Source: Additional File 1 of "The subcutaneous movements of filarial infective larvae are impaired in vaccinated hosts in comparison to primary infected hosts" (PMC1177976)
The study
The authors inoculate infective larvae (L3) of the filarial nematode Litomosoides sigmodontis under the skin of BALB/c mice, either primary-infected or previously vaccinated with irradiated larvae. Six hours after a challenge with 200 larvae they film larvae in freshly removed subcutaneous tissue and lymph nodes, to assess how the worms move in each kind of host.

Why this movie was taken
It shows a larva outside the subcutaneous tissue. An inguinal lymph node was placed between slide and cover slip, lightly crushed and viewed in RPMI medium. The text says the lymph node larvae came from a primary-infected mouse. Single panel, transmitted-light microscopy; no fluorescent marker is mentioned. The caption says the many cells in the medium around the worm are mostly lymphocytes. Magnification ×100; no scale bar or clock is visible in the two frames seen. The methods give recording at 25 frames per second for 30 s per magnification, but whether this 450-frame file keeps that timing is unsure.

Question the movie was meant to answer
How does an infective larva move once released from a lymph node into liquid medium?

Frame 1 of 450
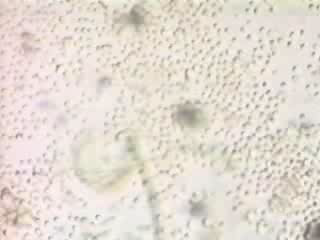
An infective larva has been freed from a mouse inguinal lymph node and now lies among the node's own cells. *L. sigmodontis* L3 enter through the skin and, as other work shows, break into collecting lymphatics, move along them toward the node and later settle in the pleural cavity [PMC6603047, PMC5438187], so this worm was probably caught in transit six hours after inoculation. Like other nematodes, it has only longitudinal body-wall muscle, working against a pressurised body cavity and an elastic cuticle. Contracting one side while the opposite side relaxes bends the body, and passing those bends along it can produce thrust if the surroundings resist. Tissue and narrow lymph vessels offer walls to push on, whereas RPMI offers mainly viscous drag. The film therefore asks what the motor pattern achieves without tissue confinement, although slide and cover slip still limit movement in depth.

The likely larva is the slender body, only about two lymphocytes wide, running out of view beside a pale, blurred loop. The loop is probably another stretch of the same worm, coiled out of focus, which would mean strong bending already. The small, separate cells all around, mostly lymphocytes, show that crushing dispersed the node's contents; darker clumps may be tissue remnants. One frame cannot establish motility, direction, or which end is the head, nor any attack by host cells.

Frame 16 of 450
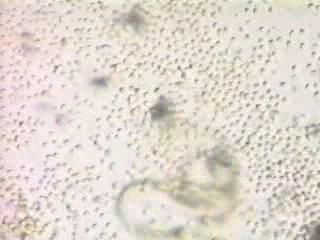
The larva is alive and thrashing, rebuilding its whole posture within 15 frames, about 1 s. (The worm advances in a regular pattern of one short and two longer steps, as if three of every five recorded pictures were kept, so this file probably runs at about 15 frames per second of real time, not 25.) The pale loop does belong to the worm: it tightens into a small coil, opens into a broad arch, closes into a ring, and the body ends folded into an open loop beside an overlapping bundle. Midway, near frame 8, a second arch curves over a tissue clump and meets the first in a deep opposite turn. Bends this deep imply that long stretches of muscle shorten along one side, then relax as the opposite side and the elastic cuticle reverse the curve. At this scale viscosity should damp coasting almost at once, so continuing muscle work probably drives each new shape.

Distant lymphocytes stay nearly in place while two tissue clumps beside the worm are displaced, so the larva is stirring its surroundings by contact or local flow. The visible coils shift across the node cells, but parts of the body leave view, so net travel remains unproven. Vigorous bending without walls to push on may be inefficient propulsion.

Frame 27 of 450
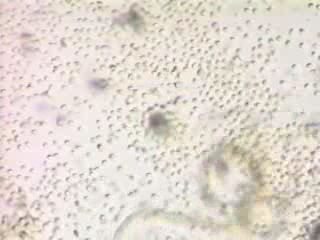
The larva keeps winding and unwinding, and a coil returns almost where the last one was. The folded bundle tightens into a ring by frame 20, breaks up into a small hook and then a broad sweep by frames 23–25, and is a ring again at frame 27. Meanwhile the open loop beside it stretches into a low arch slipping out of view. Ring to ring took about 0.5 s at the likely 15 frames per second, but one repeat does not establish a rhythm.

In *C. elegans*, cholinergic motor neurons contract muscle on one side while GABAergic neurons inhibit the opposite side, and losing that inhibition slows undulation [PMC7986531]; similar wiring probably allows these quick reversals. The coil is blurred, so it may be a helix leaving the focal plane rather than a closed circle.

Lymphocytes near the worm are rearranged and the two nearby tissue clumps shift slightly, while distant cells hold still. The new ring surrounds one clump in projection, but this does not show gripping. Progress beyond the coil's neighbourhood is still not evident.

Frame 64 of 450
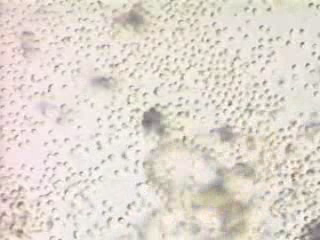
The larva keeps thrashing without a steady swimming wave, throwing different stretches of its body into bends at the same time. The ring winds into a tighter spiral by frame 33, reopens at frame 39, and becomes two loops meeting at a crossing by frame 45. Smaller overlapping folds follow; at frame 58 one stretch is nearly straight while another stays bent, then a broad loop forms again. Separate regions of body-wall muscle are therefore probably contracting out of step. Whether neighbouring loops curve in opposite senses is unclear where the body overlaps.

Stretches sharpen and blur independently, supporting writhing in depth as well as sideways. The clump that seemed enclosed by the ring now lies outside the loop, so the larva was not holding it; the larger clump has shifted and changed outline, probably from pushing or flow. Over about 2.5 s, the larva remains in the same neighbourhood, so this effort yields little obvious progress, perhaps because loose lymphocytes yield instead of offering firm purchase.

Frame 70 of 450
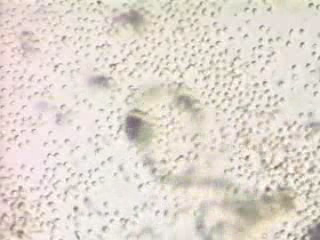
The larva throws its loop outward past the two tissue clumps, a reach made by unbending part of the body, not clear travel. The rounded loop changes little through frame 65, then lengthens toward the clumps from frames 67 to 69. By frame 70 its far arc is faint and its near side is an almost straight stretch leading back to a still-folded bundle. Muscle in the straightened stretch has probably relaxed or come into balance across the body, while other regions keep bending.

The smaller clump is swept along with the loop's advancing edge, and the larger one is shoved sideways in the last two frames. Their different paths, with distant lymphocytes almost still, argue for local pushing or dragging over stage drift; the smaller clump may even be stuck to the cuticle. Such loose objects yield when pushed, so they probably give the worm little purchase.

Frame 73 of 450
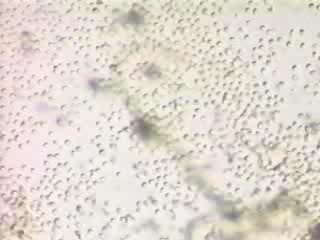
The larva carries its outward reach further by straightening the corner between its loop and the stretch leading back to the folded bundle. That corner flattens over frames 71–72, and by frame 73 the body traces a long, nearly straight diagonal past the larger clump. A sharp turn now sits beside the bundle. Either the bend travelled along the body, or muscle evened out at the old corner while one side contracted at the new one; three frames cannot separate these.

The faint far arc moves outward too, and the smaller clump goes with it, strengthening the case that it is dragged or stuck to the cuticle. The larger clump moves much less, so the body probably slides across it or lies at another depth. The leading stretch now reaches a third clump, which barely shifts, but whether this is the worm's tip is unclear. With the bundle still in place, this remains extension rather than demonstrated travel.

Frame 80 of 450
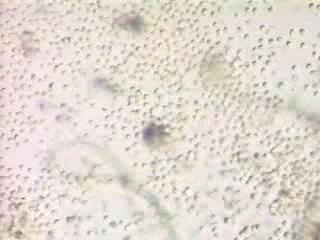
The larva peels its extended stretch off the larger tissue clump, then abruptly rebuilds its whole posture. Through frame 78 the straight segment swings sideways and bows into an arc while still joined to the folded bundle, so muscle on its concave side is probably shortening again. The larger clump is left almost in place and the third barely shifts, so neither was firmly held.

By frame 79 the worm is hardly visible, and by frame 80 the bundle has gone. A pale open loop lies on the opposite side of the larger clump, with another stretch at the far edge, probably the same worm, although their connection is out of view. The film's short-long-long stepping continues unbroken across the change, with no sign of a longer gap, so a real sweep through another depth, within about 0.1 s, is the likelier reading. Lymphocytes along its path are reshuffled while distant ones hold still, so the stage did not move. The smaller clump has left its place, perhaps carried outward and out of focus. Relocating the bundle is the largest displacement so far, but sustained travel is still unproven.

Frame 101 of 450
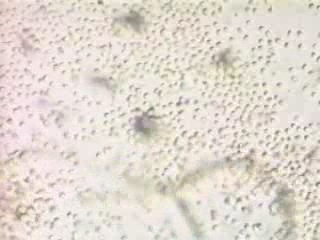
The larva keeps throwing large bends, alternating between broad, open curves and tighter folds, and parts of it soon swing back over its old ground. A low arch appears at frame 87, a narrow arch stands where the folded bundle used to lie by frame 90, and by frame 97 a long, smooth arch spans much of the view. By frame 101 that arch has given way to two curved stretches that meet or cross, with a tighter turn beyond, again over the bundle's old site. Contraction along the broad arch probably keeps to one side, then breaks into separately bent regions as opposing muscle takes over. Between these poses the body blurs almost to nothing, consistent with rapid movement through depth.

A clump sharpens near where the pale blur lay, perhaps the smaller clump carried outward earlier. Between frames 91 and 94, it and the larger clump shift away from the worm while the farthest clump barely moves, so the sweep probably pushed fluid and loose tissue ahead of it. Over about 1.4 s the worm shows no steady advance: the sudden relocation looks more like a swing, although much of the body lies out of view.

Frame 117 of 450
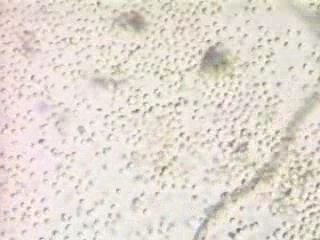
The larva first rocks between neighbouring bends, then abruptly shifts and opens into a long, gentle curve. Through frame 112 two arches meet or cross: one rises at frame 104, the other dominates at frame 109, and both blur between. Opposing body-wall muscle is probably contracting and relaxing quickly in adjacent regions, though the overlap hides how the arches connect. This flexing moves the worm little.

Between frames 112 and 114, about 0.1 s, both arches vanish, and by frame 117 one extended stretch, with a shallow double curve, runs out of view past the clumps, with another stretch near its far side. Contraction is now probably weaker or more evenly balanced across the body.

The large clump nearest the arches is swept off in that same gap: at frame 113 it is only a smear partway toward the next clump, and at frame 114 a single larger clump sits close to where that next one lay. The sweep therefore probably drove one into the other. Distant cells hold still, so the stage did not move, and the film's regular stepping gives no sign of a longer gap. This second relocation again comes as a lunge, not steady swimming.

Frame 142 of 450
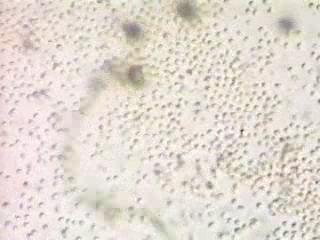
The larva now sweeps its long body back and forth across the clumps, so the earlier relocations look more like wide swings than steps of travel. By frame 121 a nearly straight stretch ends, in projection, at the large clump; by frame 125 a low arch lies where its far end was, at frame 127 one stretch makes an S past the clump, and after a blurred phase an L-shaped bend appears at frame 134. By frame 138 the worm hooks sharply beside the clumps, on the opposite side from where it lay at frame 117, and by frame 142 that hook has opened into a broad, faint arc. Contraction probably shifts quickly between the two sides of the body wall and along its length, while the blur suggests that much of the arc lies at another depth.

A separate dark clump appears farther off by frame 120 while the merged one shrinks, so either the pair came apart or the worm brought another into view. The large clump shifts only modestly until frame 129, arguing against firm attachment, but is swept far across by frame 131. A neighbouring strand is displaced too, while the far clump holds nearly still, consistent with local pushing or flow. Over about 1.7 s, the worm moves its surroundings and changes sides, without steady progress.

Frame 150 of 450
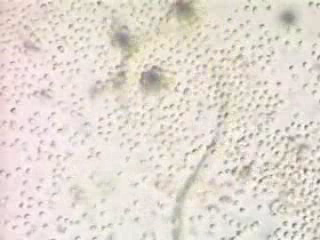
The larva unwinds its broad arc and, by frame 150, has thrown one stretch of body into a gentle double bend through the loose lymphocytes. At frames 145–147 the arc's lower half fades while its upper limb straightens past the large clump and leaves view on the far side; by frame 149 only a short curve remains there. The worm may have slid lengthwise along its own curve, or tilted out of focus as muscle on the concave side relaxed. The new stretch leaves view close to where the arc did at frame 142, favouring another swing over net travel, though the order of body regions cannot be traced. Its fading inner end may be the worm's tip or a part leaving focus.

The large clump is pushed aside by frame 145 and then stays nearly put, and the strand beside it is left behind, so neither was firmly attached. The next clump makes its main shift only at frame 150, perhaps nudged by a blurred part of the body. The abrupt final change falls within a single step of about 0.08 s, so the body can swing into a new shape that quickly, or come into focus that quickly.

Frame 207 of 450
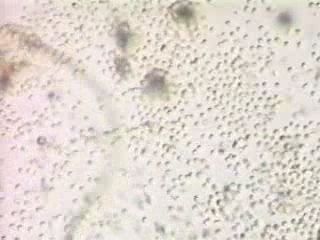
The larva keeps reversing large bends, and its visible body shifts from beside the denser lymphocytes to the sparser side. It hooks over the large clump by frame 159, spreads into a wide arch by frame 169, and folds into a double bend by frame 179, with a tight turn at one end and a broad, opposite curve next to it. The double bend lasts through frame 185, and from frames 182 to 184 both turns shift the same way, either as a brief travelling wave or because the body swings as a whole. It is then replaced at once by a blurred tent-like arch, so no wave is sustained. A lower arch follows by frame 197, and by frame 207 a faint bow faces the clump with both ends out of view. The double bend is the clearest sign yet that opposite sides of the body wall contract in neighbouring regions.

The large clump stays almost in place, while the loose strand beside it is pushed up against the next clump and lymphocytes thin out along the worm's path. A dark clump appears beside the bow from frame 200, perhaps dragged into view. Over about 3.8 s, the effort again mostly stirs the surroundings; a change of side is not yet sustained travel.

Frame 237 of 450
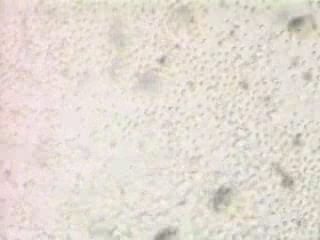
The larva throws alternating bends along its body until a focus change hides it. The bow becomes a shallow double curve by frame 212 and a sharp hook by frame 217. At frame 222 one continuous stretch forms a clear S, turning one way before looping back the other, so neighbouring regions of body wall are probably contracting on opposite sides. By frame 227 a broad arch and a separate C-shaped curve suggest more alternation, though their link is out of view. Bends spaced like this could be a passing wave, but the samples are too sparse to show one travelling.

The S sweeps close beside the large clump without shifting it, while lymphocytes are thinned inside the loop and crowded outside, so loose cells yield where the clump does not.

From about frame 229 the familiar clumps and cells steadily blur together and others then sharpen, which means the focal plane moved. That confirms depth for the worm to writhe in; its disappearance shows neither departure nor arrest.

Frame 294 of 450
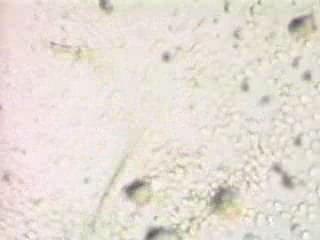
The larva is still thrashing once the focus settles on its level: the same deep, reversing bends return, among a second set of clumps that now come into focus. An arch near the sparse side at frame 247 is followed by a low arch above these clumps at frame 256. By frame 265 the body makes a hairpin around the nearest clump, with the opposite curve at one base. Both cuticle edges are sharp around the turn, so this bend lies mostly in one plane rather than being an overlap in depth. Inner-side muscle is probably strongly shortened while the outer side stretches, reversing in the next region.

The hairpin opens into a broad arc by frame 275. The body then crosses the clump at frame 285, and a nearly straight stretch lies beside it at frame 294, with a short segment visible farther off, probably the same worm.

The nearest clump shifts toward the worm's new side by frame 294, while the larger one holds still, suggesting local drag or flow. Over about 3.8 s, the body sweeps repeatedly across the same neighbourhood without clear net travel, though it was too blurred to follow around frame 244.

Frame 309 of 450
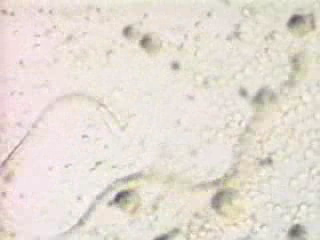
The larva makes one of its widest sweeps, then settles briefly into a shallow, wavy posture. Its body nearly leaves focus at frames 297–298. By frame 301 it forms a continuous high arch, running down beside the large clump and curving the opposite way at the far base. The arch spreads outward at frame 304 while its limb near the clump shifts little, so contraction there probably persists as bending weakens farther along. By frame 309 the body rises over the nearest clump, dips beside the large one and rises again. Opposing body-wall muscles therefore probably contract in successive regions, although no wave is seen travelling. A separate thin arch is probably the same worm looping back, but a second larva cannot be excluded.

The sweep carries the loose strand away from the large clump by frame 301. Between frames 307 and 309, about 0.1 s, lymphocytes are cleared from between the clumps and new clumps arrive, first as a moving smear at frame 308, so the worm's motion probably swept them in. The large clump stays put, and steady advance remains undemonstrated.

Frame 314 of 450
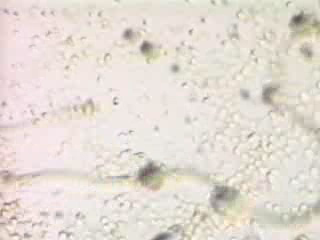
The larva shows its clearest hint yet of bends moving along the body, but the shift is brief and flattens within about 0.35 s. Between frames 309 and 311, roughly 0.15 s, the crest over the nearest clump and the dip beyond it both shift past the large clump, perhaps as contraction passes along the body wall, perhaps as the worm slides lengthwise carrying its curves. They look unchanged at frame 312, but that step is one of the film's short ones, about 0.04 s, so it does not show a real pause. By frame 314 they have sunk into a much shallower double curve, so opposing muscle there is probably more evenly balanced.

At frame 310 a faint curve links this body to the thin arch, making a second larva unlikely. That arch swings down to the nearest clump, closing a teardrop-shaped loop by frame 311, then the loop flattens as its upper stretch moves away.

The nearest clump shifts steadily toward the large one, which hardly moves, so the body is probably dragging or pushing it. Such yielding contact again shows no net advance.

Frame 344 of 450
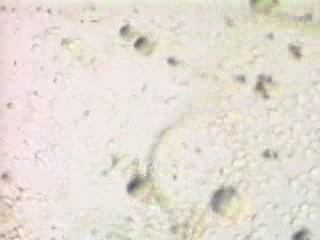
The larva swings from two separate hooks into a long S, then presses a bend against the nearest clump. At frame 319 a wide C lies on the sparse side while another hook, probably the same worm, curves through the dense lymphocytes. After a blurred phase, low arches rise near the large clump, and by frame 339 one continuous body turns one way, then the other. Neighbouring body-wall regions are therefore probably contracting on opposite sides. By frame 344 the upper curve lies closer to the nearest clump, through a travelling bend or a sideways sweep. That clump barely moved until the body's convex side reached it, then shifted away, so pushing is likely; the large one again held still.

At frames 324–334 the nearest "tissue clump" shows a smooth, round rim, so it may be a fat droplet or bubble, like the smooth, refractile spheres in the paper's subcutaneous clips. The focus also changes, so blurred lymphocytes do not mean cell loss. No net advance is evident over about 2 s.

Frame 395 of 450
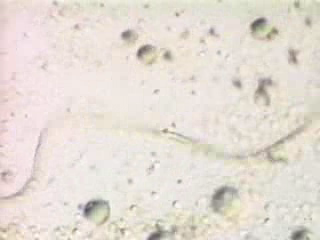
The larva stretches out of its tight folds into long, alternating curves and reaches across the whole view, though it keeps reversing them. After a bend beside the nearest round object by frame 353, frame 356 exposes one of its longest continuous stretches, arching out, rounding that object and doubling back; separate wavy stretches appear at frame 361. At frames 371–375 successive bends hold nearly the same place while they deepen or flatten, so they look more like standing curves than a travelling wave. By frame 378 one continuous body crests, dips and rises again; this shape is nearly lost at frame 387, and a broader version returns at frame 395. Opposite sides of the body wall are probably contracting in successive regions, the posture expected of an undulating worm. With both ends out of view, longer waves do not prove net advance.

The nearest object is pushed aside by frame 353, then barely moves when the body crosses it at frame 369. Several "tissue clumps" now show smooth, refractile rims, so they are probably fat droplets, perhaps from fat around the node, or bubbles. Lymphocytes thin on the dense side, probably through stirring, although refocusing contributes.

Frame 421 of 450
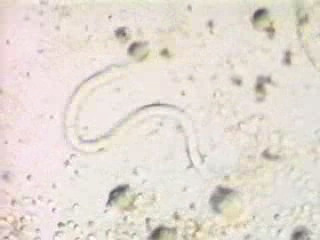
The larva turns its long curves into deep, opposing loops and keeps reversing them, in about 1.7 s. A hooked arch at frame 399 becomes a deep S by frame 403 and two crests with a blurred dip between by frame 404. By frame 408 a dip lies where the second crest had been. Either that region of body wall changed its contracting side, or the bends shifted along the body; the crests' inconsistent movement shows no sustained wave. A wide C at frame 412 opens into an angular tent at frame 417, then folds inward into a sharply focused S by frame 421. Neighbouring regions are again probably contracting on opposite sides.

The nearest droplet is pushed inward as the C reaches it, then slips partly back once the loop withdraws, arguing against firm attachment. The larger droplet beside it barely moves. The S's fading ends may be tips or parts leaving focus, and another stretch lies farther off, so this still shows strong stirring without clear net advance.

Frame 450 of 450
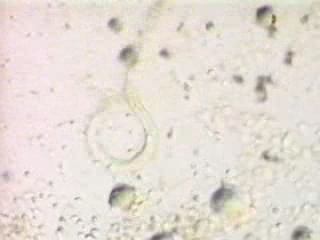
The larva ends the film as vigorously as it began, coiling and uncoiling without settling into a swimming stroke. Its S opens by frame 426 into a long hairpin whose shorter limb fades at what may be a tip. The body almost leaves focus, then closes a teardrop loop at frame 435 that widens into a ring at frame 437. Shifting, partly blurred curves follow, and a wide, nearly closed loop stands at frame 443. After a blur the body arches past the small droplets at frame 447, then forms a faint ring with a narrow neck at frame 450. Such closed loops probably need sustained contraction along one side of the body wall, which the opposite side and elastic cuticle then undo: the last wide loop gives way to the arch in under 0.3 s, and a ring is back about 0.2 s later.

The two small droplets on the sparse side are shoved aside as a blurred stretch sweeps over them at frame 445 and are drawn well apart by frame 450, while the large ones beside the dense lymphocytes hold still, again suggesting local pushing.

Across the film, the freed larva shows powerful, reversing bends but no demonstrated net travel. Its yielding surroundings may offer little purchase, though this film alone cannot show how it moves in tissue.

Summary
The infective larva bends by shortening longitudinal body-wall muscle on one side while the other side relaxes against internal pressure and an elastic cuticle; this mechanism is known from other nematodes. Freed from the crushed node, it thrashed in every clearly focused interval. The film probably spans about 30 s, because its regular short-long-long stepping fits three of every five 25-per-second pictures being kept, about 15 per second.

It coiled and uncoiled in one neighbourhood for roughly the first 4 s, with ring to ring taking about 0.5 s (frames 20–27). It then reached outward by straightening (frames 65–73, 4.3–4.9 s) and abruptly changed place near frame 80 (5.3 s), but loops lay over the old site again by frames 90–101. Wide sweeps followed to about 15 s, taking the body back and forth past the same clumps. The focus moved from about frame 229 (15 s), so the worm's blurring there was not arrest. S-shapes and long alternating curves (frames 222, 309, 371–378, 395) alternated with hairpins and closed loops, ending in a faint ring (30 s). Lymphocytes and some loose objects were pushed around; others held still.

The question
The movie answers this partly. In liquid the larva moves by fast, deep, irregular bending: it coils, straightens, sweeps and reverses within fractions of a second, without a sustained swimming wave. Coils at frames 20–27 and 450, the hairpin at frame 265 and the S at frames 222 and 421 show this best. Bends appeared to shift along the body only briefly (frames 182–184 and 309–311), and sliding or swinging could explain that; at frames 371–375 they stood in place.

Net travel was not demonstrated: relocations near frames 80 and 117 look like swings completed in about 0.1–0.2 s. No recording gap is evident there beyond the regular thinning of frames. However, the worm's ends often leave view and focus changes. In other work, larvae inside lymphatic collectors advance in one direction and deform the vessel wall, from which wall support was inferred [PMC6603047], and the caption of this paper's subcutaneous clip describes S-bends leaning on tissue. Lack of purchase in liquid fits both but remains an inference here.

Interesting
1. Neighbouring body regions bend oppositely (frames 222, 309, 421), yet no wave persists. The larva may need mechanical feedback from walls to coordinate its bends. The pattern is well supported, the cause speculative. Whole-body curvature could be tracked in RPMI, viscous medium, collagen gel and vessel-sized channels.

2. In-focus stretches of cuticle carry no obvious coat of host cells despite dense lymphocytes (frames 150, 265). Attachment may be weak in this primary-infected host, or thrashing and crushing may dislodge cells. Another clip of this paper shows a larva with host material stuck to it, so attachment is visible when it is heavy, though that clip is at higher magnification. Confidence is low at this resolution. Larvae from primary and vaccinated mice could be stained for leukocytes and antibody, with and without immobilisation.

3. Some round objects, probably fat droplets or bubbles, yield when the worm pushes, while the larger one often stays put (frames 309–314, 344). Fixed objects might offer purchase that loose cells do not. Unequal displacement is clear, its mechanical meaning uncertain. Lipid dye would identify them; larvae could be filmed among fixed and free beads while tracking displacement.

